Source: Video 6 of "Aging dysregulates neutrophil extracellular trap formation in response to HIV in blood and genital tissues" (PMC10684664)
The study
The authors expose neutrophils from women's blood and genital tissues to non-infectious, GFP-labelled HIV virus-like particles (VLPs) and follow the release of neutrophil extracellular traps (NETs), which are extracellular DNA fibres coated with antimicrobial proteins. They compare women before and after menopause.

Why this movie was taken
It belongs to the part asking how NETs are released and whether cell death is involved. Purified human blood neutrophils were given HIV-VLPs with annexin V dye in the medium; annexin V binds phosphatidylserine exposed when membranes are disrupted. Green is probably the HIV-VLP GFP signal, visible when many particles gather in NETs, and red probably annexin V, with overlap yellow to orange; the colours are not stated for this file. Single panel, IncuCyte time-lapse, 10x objective, 37°C. The printed clock runs from 0 to 3 h. Field 1.09 x 0.97 mm; scale bar 400 µm. The donor's age group is not given.

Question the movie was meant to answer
Does annexin V label NETs formed after HIV stimulation, and when do any labelled or unlabelled NETs appear?

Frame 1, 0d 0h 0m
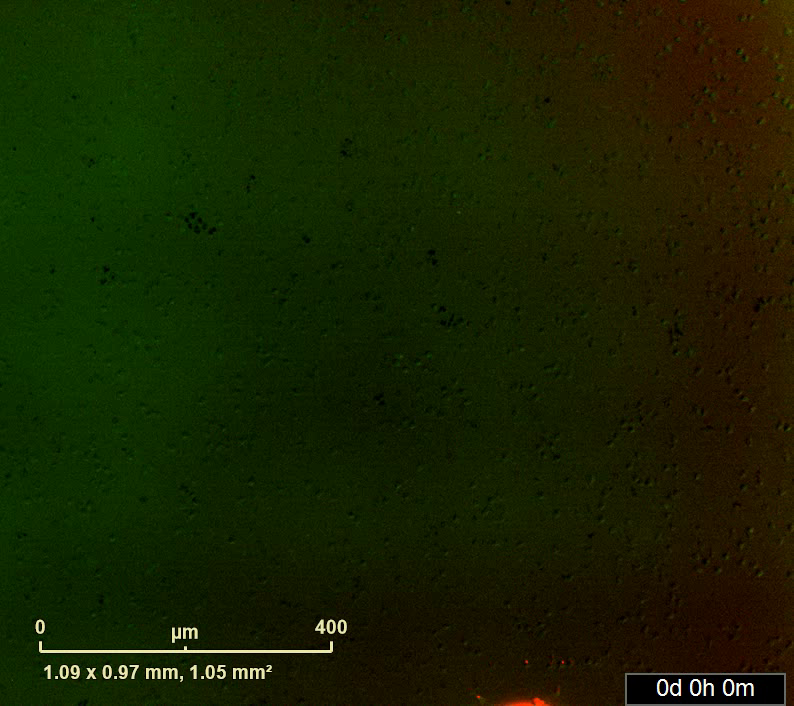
Human blood neutrophils, short-lived cells about 10 µm across with lobed nuclei and granules full of proteases and antimicrobial proteins, are settling in a dish with HIV-like particles. In other work, neutrophils that sense virus can decondense their chromatin and expel it as a NET, either by rupturing and dying over hours or by a faster release that can leave the cell intact. The experiment probes which route operates here. A web that gathers many GFP-labelled particles should become visible through the VLP signal, while annexin V binds phosphatidylserine, which healthy cells keep on the inner face of the plasma membrane and expose when that membrane is disrupted or the cell undergoes apoptosis.

At the start, nearly all the neutrophils appear unlabelled: they lie as single small bodies or in loose groups, such as a cluster of about ten, darker than the surrounding medium. Their membranes therefore show no detectable phosphatidylserine exposure, and no VLP-laden NET is visible. The exception is one large, intensely annexin V-positive mass cut off by the field edge, with a few specks nearby. It is probably debris or cells damaged during purification, though a very early NET cannot be excluded. The broad, uneven haze probably reflects unbound reagents and illumination, and could hide weak labelling.

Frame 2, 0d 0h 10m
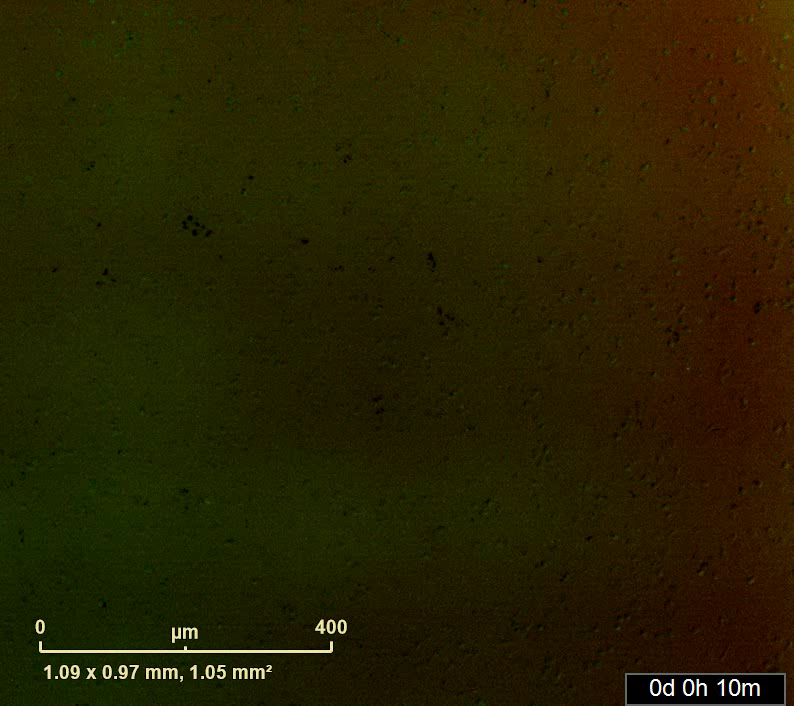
The neutrophils have not visibly released NETs or exposed phosphatidylserine in the first ten minutes of contact with the VLPs, but many are not at rest. Only about a quarter of the small cell bodies stay within 4 µm of where they were, so many neutrophils are probably crawling or still settling onto the dish; a focus change that alters their relief could add to this. The darkest bodies, including the cluster of about ten, stay almost exactly in place. All remain without clear annexin V labelling, so their membranes probably remain intact, and no bright VLP-laden web has formed. In other work, receptor signalling, oxidant production and chromatin loosening can precede NET release, and none of these would show with these markers.

The large annexin V-positive mass and its specks have left the field, although the field itself barely shifted. It was therefore probably loose debris or damaged cells carried off by the medium, which makes an anchored early NET less likely. The VLP haze has evened out while the annexin V background has risen broadly between cells, so both probably reflect free reagents mixing or uneven illumination, not cell death.

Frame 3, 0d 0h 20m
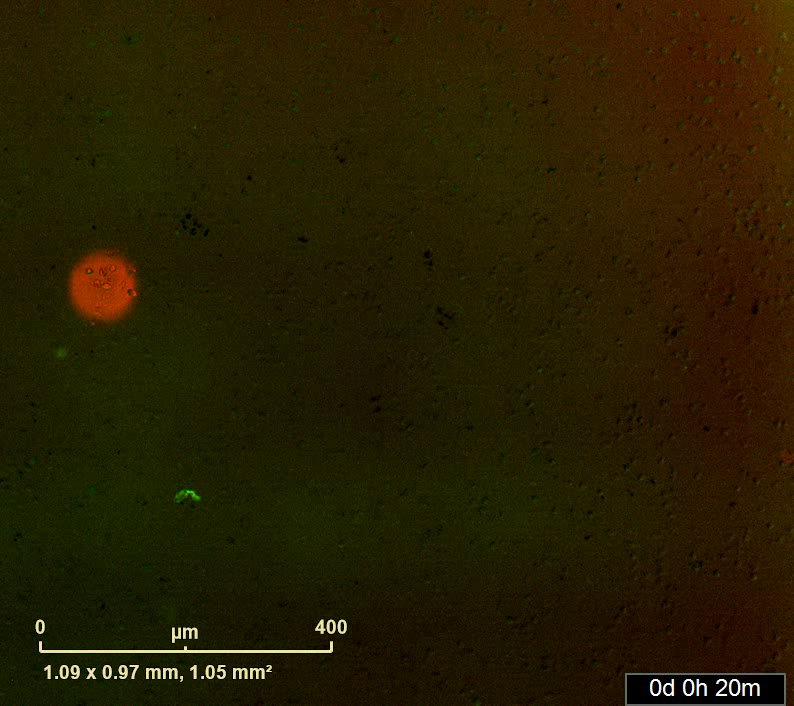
One small group of neutrophils has probably released the first NET within 20 minutes: a sharp, arched VLP-rich strand about 35 µm wide now lies where those cells sat dark and unlabelled ten minutes ago. NET DNA and its cationic proteins could trap many particles at once, which would explain such a sudden signal. The strand has no clear annexin V labelling, so it gives no sign of exposed phosphatidylserine. This speed fits the rapid release route, reported elsewhere within 5–15 min and without loss of viability [PMC4682131], better than slow lytic death, but a VLP clump that settled onto the cells would look similar.

An intense annexin V-positive disc, about 95 µm across, also appears around another cell group. Its even brightness and soft rim, with crisp cell outlines inside, suggest a floating labelled particle out of focus, though membrane disruption in that group cannot be excluded. Most other neutrophils are unlabelled, so any response is local, although many of the single cells are still shifting their positions.

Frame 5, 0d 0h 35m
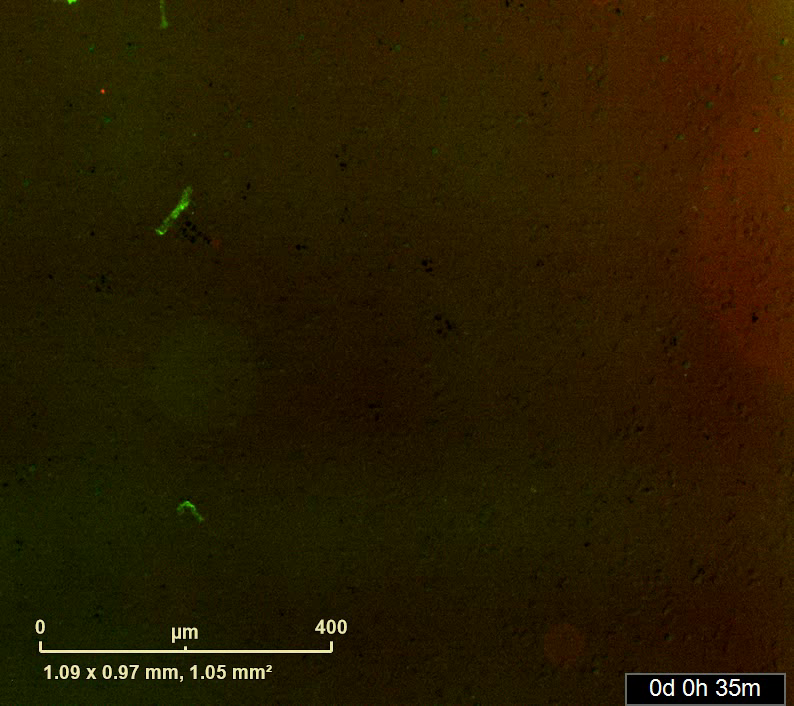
More VLP-rich strands have reached the neutrophils, still without clear annexin V labelling, so any NETs formed by 35 minutes show no detectable phosphatidylserine. A strand about 80 µm long lies beside the cluster of ten cells. A strand of similar length appeared at 25 minutes more than 100 µm away and then left that spot, so this may be the same one carried by the medium. Others show at the field edge, where a shift of about 12 µm has uncovered new ground, so they need not have just arrived. These are probably NETs shed elsewhere, their sticky DNA gathering VLPs, although VLP aggregates remain possible. The nearby cluster is still dark and intact, so it need not be the source.

The first arched strand stays in place while one arm trails further out, as an anchored, flexible fibre would; whether it formed there or settled remains open.

The annexin V disc has gone, leaving the cells it covered dark and in place. This supports a floating particle over membrane disruption. A broader, fainter annexin V disc now enters from the opposite side of the field, and a faint VLP disc hangs over the middle, so particles carrying either label are probably drifting well above the cells.

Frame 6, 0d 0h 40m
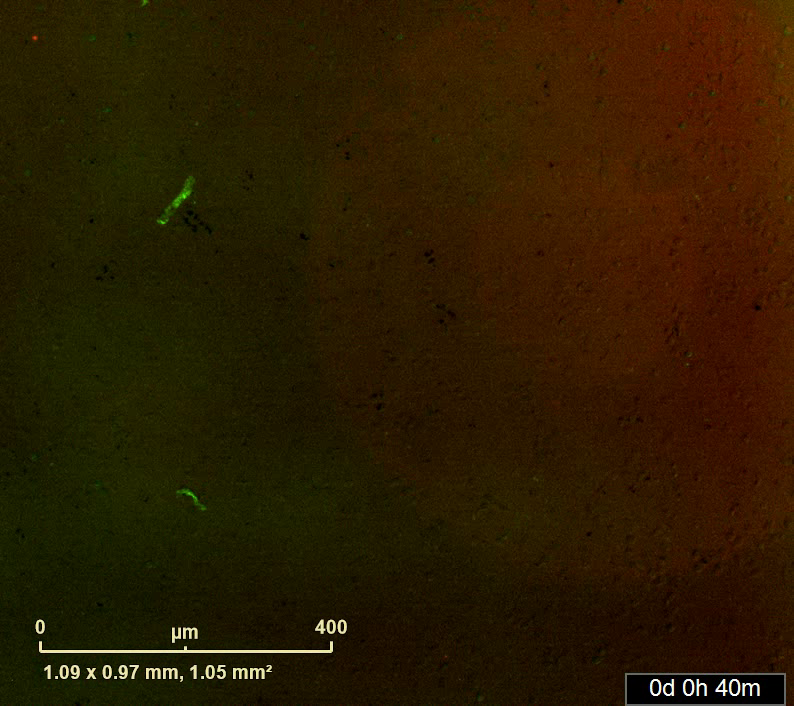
The two main VLP-rich strands have held their positions among the neutrophils, so they are probably attached to the dish or to cells, as sticky NET DNA would be. The longer one, about 80 µm, has stayed beside the cluster of ten cells while loose material around it moved, so it no longer looks like a strand adrift in the medium. It may have been carried there and caught, or simply settled as a VLP aggregate. The smaller strand has opened from a bent arch into a shallower curve in place, which fits a flexible fibre more than a rigid clump.

Neither strand has gained clear annexin V signal, and the cluster's cells remain dark and separate, giving no sign of phosphatidylserine exposure. Annexin V now forms two overlapping pale discs, one about 300 µm across and the other at least 670 µm, each with a definite rim and with unlabelled cells still sharp beneath. They are probably annexin V-positive particles floating far out of focus, not a wave of cell death among the settled neutrophils. The faint speck beside the cluster has gone, as a floating particle would.

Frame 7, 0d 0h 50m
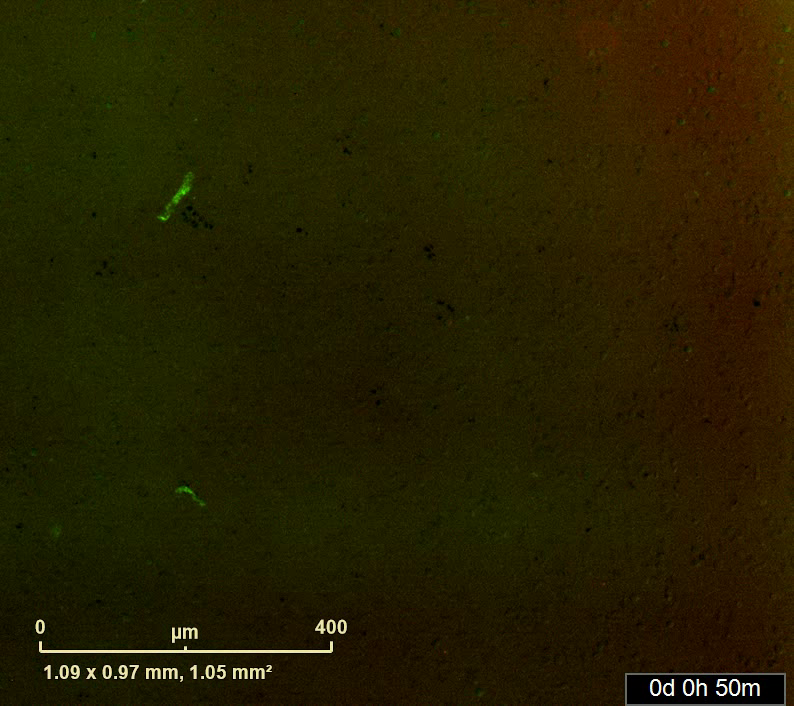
The neutrophils show no new NET release or phosphatidylserine exposure in these ten minutes. Both VLP-rich strands keep their places relative to neighbouring cells, with nearly the same length and shape and no clear annexin V signal. They therefore look like stable, attached material, as NETs held together by DNA would be, though settled VLP aggregates could persist in the same way. Their VLP signals are not falling together: since 35 min the thin curved strand has lost about 30% and the longer one about 9%. Bleaching alone should dim both more evenly, so the thin strand may be losing particles or DNA. The cluster of ten cells beside the longer strand is still dark and separate, with no sign that those cells are rupturing or feeding more material into it.

The two broad annexin V discs have gone while the cells beneath stayed in place. Annexin V bound to dying cells should have remained on them, so this supports floating particles and argues further against a wave of cell death. A faint, soft annexin V disc and a blurred VLP-positive spot are probably more of these. The VLP fragment at the field edge is almost out of view only because the field shifted by about 6 µm.

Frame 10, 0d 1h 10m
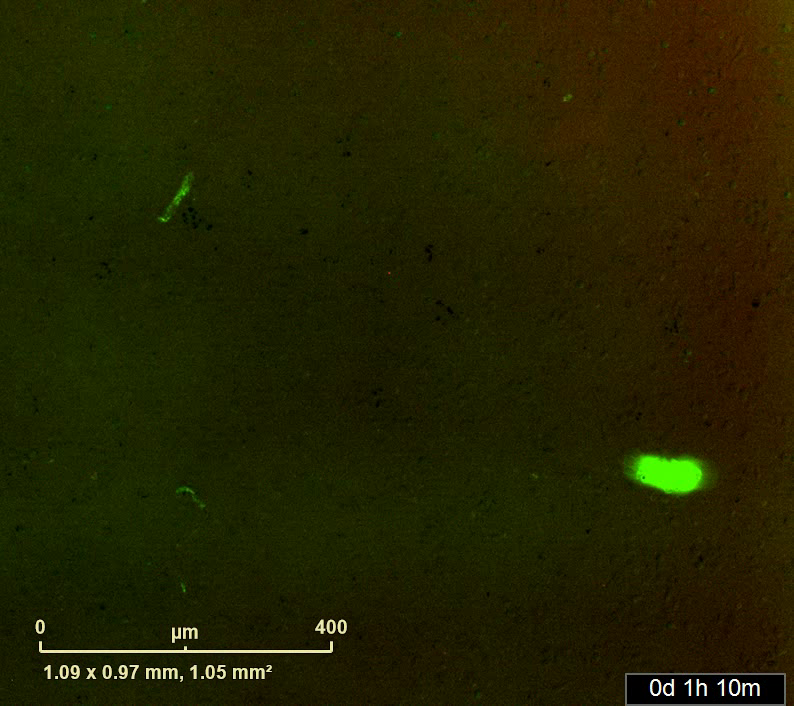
The neutrophils may have shed a much larger NET by 1 h 10 min: a blurred VLP-laden mass about 95 µm wide and 50 µm tall, several cell widths across, now lies where there was no VLP build-up five minutes earlier. No large cell group occupied that spot, so the mass was more probably carried in than released in place, either as shed NET that had trapped many particles or as a VLP aggregate. It shows no clear annexin V, but its VLP signal is saturated and could mask a weaker label. A short VLP-rich sliver, about 12 µm long, also lies roughly 130 µm from the curved strand, and a similar piece lay about 70 µm from there at 1 h 5 min, so it probably drifted too.

Another intense VLP-rich mass showed at the field edge at 1 h 5 min, but only while a shift of about 14 µm exposed that strip; its disappearance when the field moved back is not evidence that it drifted or broke up.

The two older strands stay put, and the cluster of ten cells remains dark, with no phosphatidylserine exposure. Annexin V clearly labels only a dot smaller than a cell. A cell-sized VLP-rich speck shifted about 25 µm relative to its neighbours in five minutes, so it is either loose debris or a moving cell.

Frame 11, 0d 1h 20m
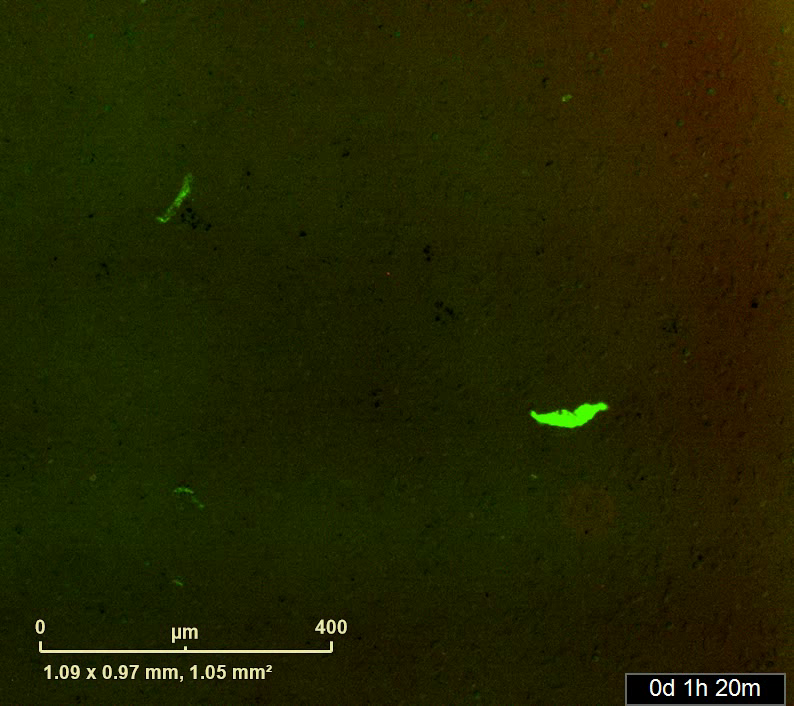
The large VLP-laden body has probably drifted and settled rather than been released where it now lies. A sharp, bent ribbon about 105 µm long and 30 µm across lies roughly 155 µm from the blurred mass of ten minutes ago, whose site is empty with no VLP residue. If they are the same object, the 50 µm height seen then was inflated by defocus or a different orientation. In other movies of this study, large bright masses likewise come in blurred and rest nearby in sharp focus minutes later. A tapered, folded sheet fits shed NET material compacted with trapped particles, but an aggregate or fluorescent fibre could look alike, and no cell is seen feeding it. Its edges show no clear annexin V rim, though its saturated VLP signal could still hide labelling inside.

The two older strands remain anchored, and the cluster of ten cells still shows no phosphatidylserine exposure. The short VLP-rich sliver has turned but kept its place, as a piece caught at one point would. The cell-sized VLP-rich speck has stopped moving, so loose debris that settled now seems likelier than a crawling cell. A new faint annexin V disc, about 70 µm wide and soft-edged, is probably another floating particle.

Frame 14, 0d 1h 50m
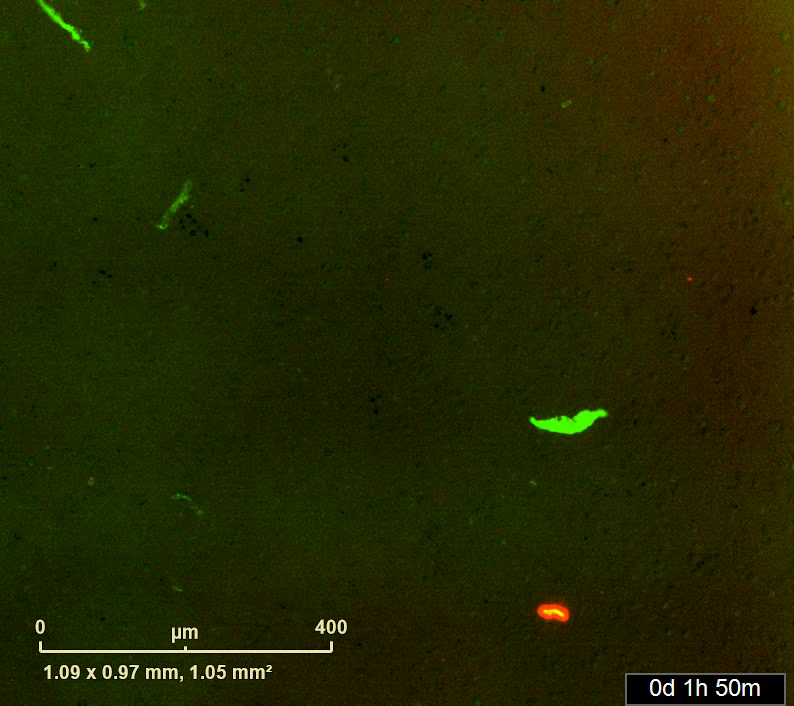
The first candidate for a settled NET with disrupted membranes appears between 1 h 40 and 1 h 50 min: a bean-shaped body about 45 by 25 µm, with strong annexin V around a core that probably also carries VLP signal. It could be a clump of damaged neutrophils, with phosphatidylserine exposed around trapped particles, or a NET mixed with membrane remnants; part of its thick rim may be blur. Very intense annexin V could also spill into the VLP channel and mimic the overlap, although the mass at the start of the recording reached the same annexin V display limit without any VLP signal. No comparable cell group lay there earlier, so the body probably drifted in, and its arrival does not date the membrane damage.

By 1 h 40 min a VLP-rich fibre, with about 130 µm in view, also reached in from the field edge. Its free tip then held position while the bent shaft behind it straightened, as a flexible NET fastened at its end might. Like the settled ribbon, it shows no clear annexin V. The cluster of ten cells stays dark, so labelled and unlabelled candidate NETs now coexist without visible widespread cell death.

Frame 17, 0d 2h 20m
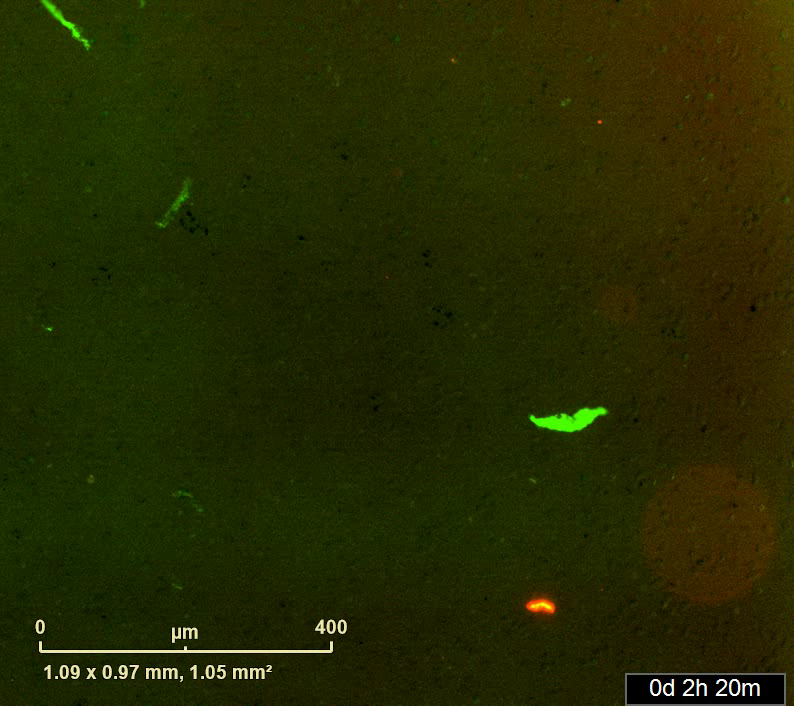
The annexin V-positive body that appeared by 1 h 50 min has settled rather than expanded, so it gives no sign of ongoing NET release. It shifted about 18 µm relative to the nearby ribbon by 2 h, then stayed put, and its thick annexin V rim narrowed, leaving a body about 40 by 20 µm with overlapping signals through most of its length. The earlier rim was therefore probably widened by defocus as the body came to rest. Damaged cells with trapped particles, or a NET mixed with membrane, remain possible, as does spillover between channels.

The ribbon, fibre and older strands persist without clear annexin V labelling, as stable NETs would, although the two older strands go on losing VLP signal. A VLP-rich speck about 8 µm long, slightly smaller than a neutrophil, appears at 2 h 10 min and stays, perhaps a settled fragment or a cell that gathered particles. The cluster of ten remains dark. The soft annexin V disc, about 190 µm across with unlabelled cells still crisp within it, is probably another floating particle. Some small annexin V dots drift like debris, but one in the middle of the field has kept its place among the cells since 1 h 5 min, so it is probably a membrane fragment stuck to the dish or to a cell.

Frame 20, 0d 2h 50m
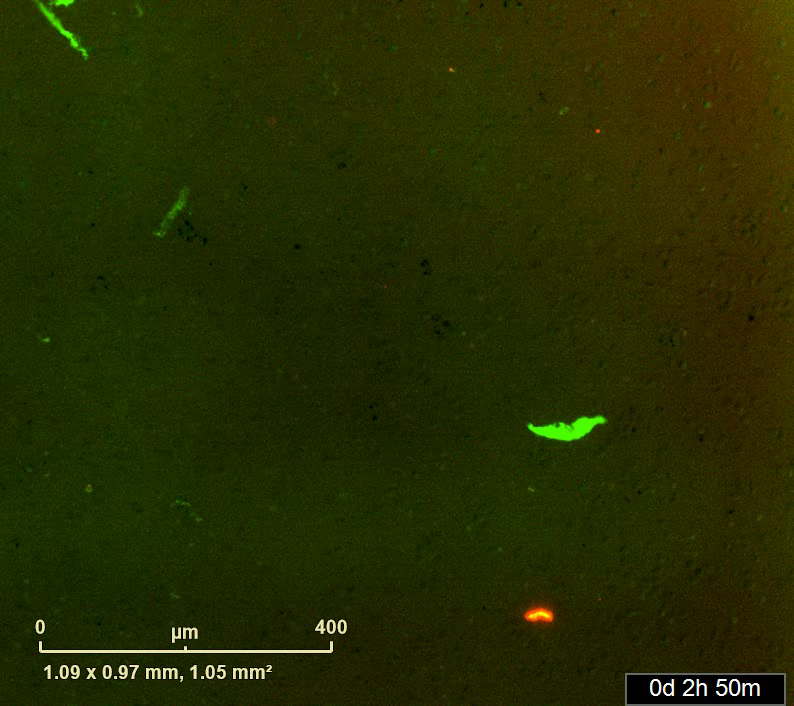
The candidate NETs and most neutrophils are in a stable state, with no clear new release or phosphatidylserine exposure in these 30 minutes. The ribbon, fibre, older strands and annexin V-positive body keep their shapes and spacing relative to neighbouring cells, as attached material would. The body neither spreads nor loses signal, so it probably contains lasting membrane damage rather than an ongoing rupture.

A second VLP-rich piece beside the fibre comes into view because the whole field shifted by about 12 µm. The same piece was exposed in the same place by similar shifts at 1 h 5 min and 1 h 40 min, so it is not a fresh NET. It was there before the fibre arrived, so the fibre may have come to rest beside, or caught on, an older attached web or aggregate.

The broad annexin V disc has gone, leaving unlabelled cells beneath, as a floating particle would. Two annexin V dots present at 2 h 20 min have held position among the cells since, perhaps as attached membrane fragments. The cluster of ten stays dark, so nearly three hours with VLPs has not brought visible widespread cell death.

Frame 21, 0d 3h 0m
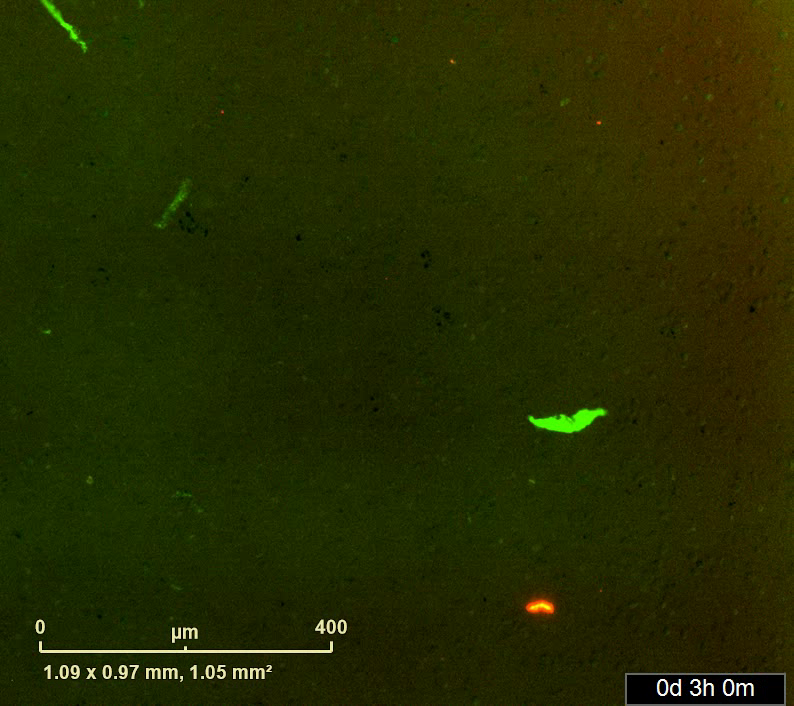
The neutrophils end the recording without a new clear release of NETs or exposure of phosphatidylserine. The ribbon, fibre, older strands and annexin V-positive body move together with neighbouring cells as the field shifts by about 11 µm, keeping their shapes and spacing as attached material would. That shift also carries the second VLP-rich piece beyond the edge, so its loss is not NET breakdown. One new annexin V dot, smaller than a cell, has appeared, perhaps a membrane fragment that settled.

At three hours the cluster of ten is still dark. Unlabelled candidate NETs were present from about 20 minutes, and the single large labelled one from 1 h 50 min, but most of the larger ones probably drifted in, so arrival times do not date release. Missing annexin V does not prove that the source cells survived: extruded DNA carrying little membrane would bind little of it even after lysis. Rapid, non-lytic release therefore remains plausible, but this field does not show it directly.

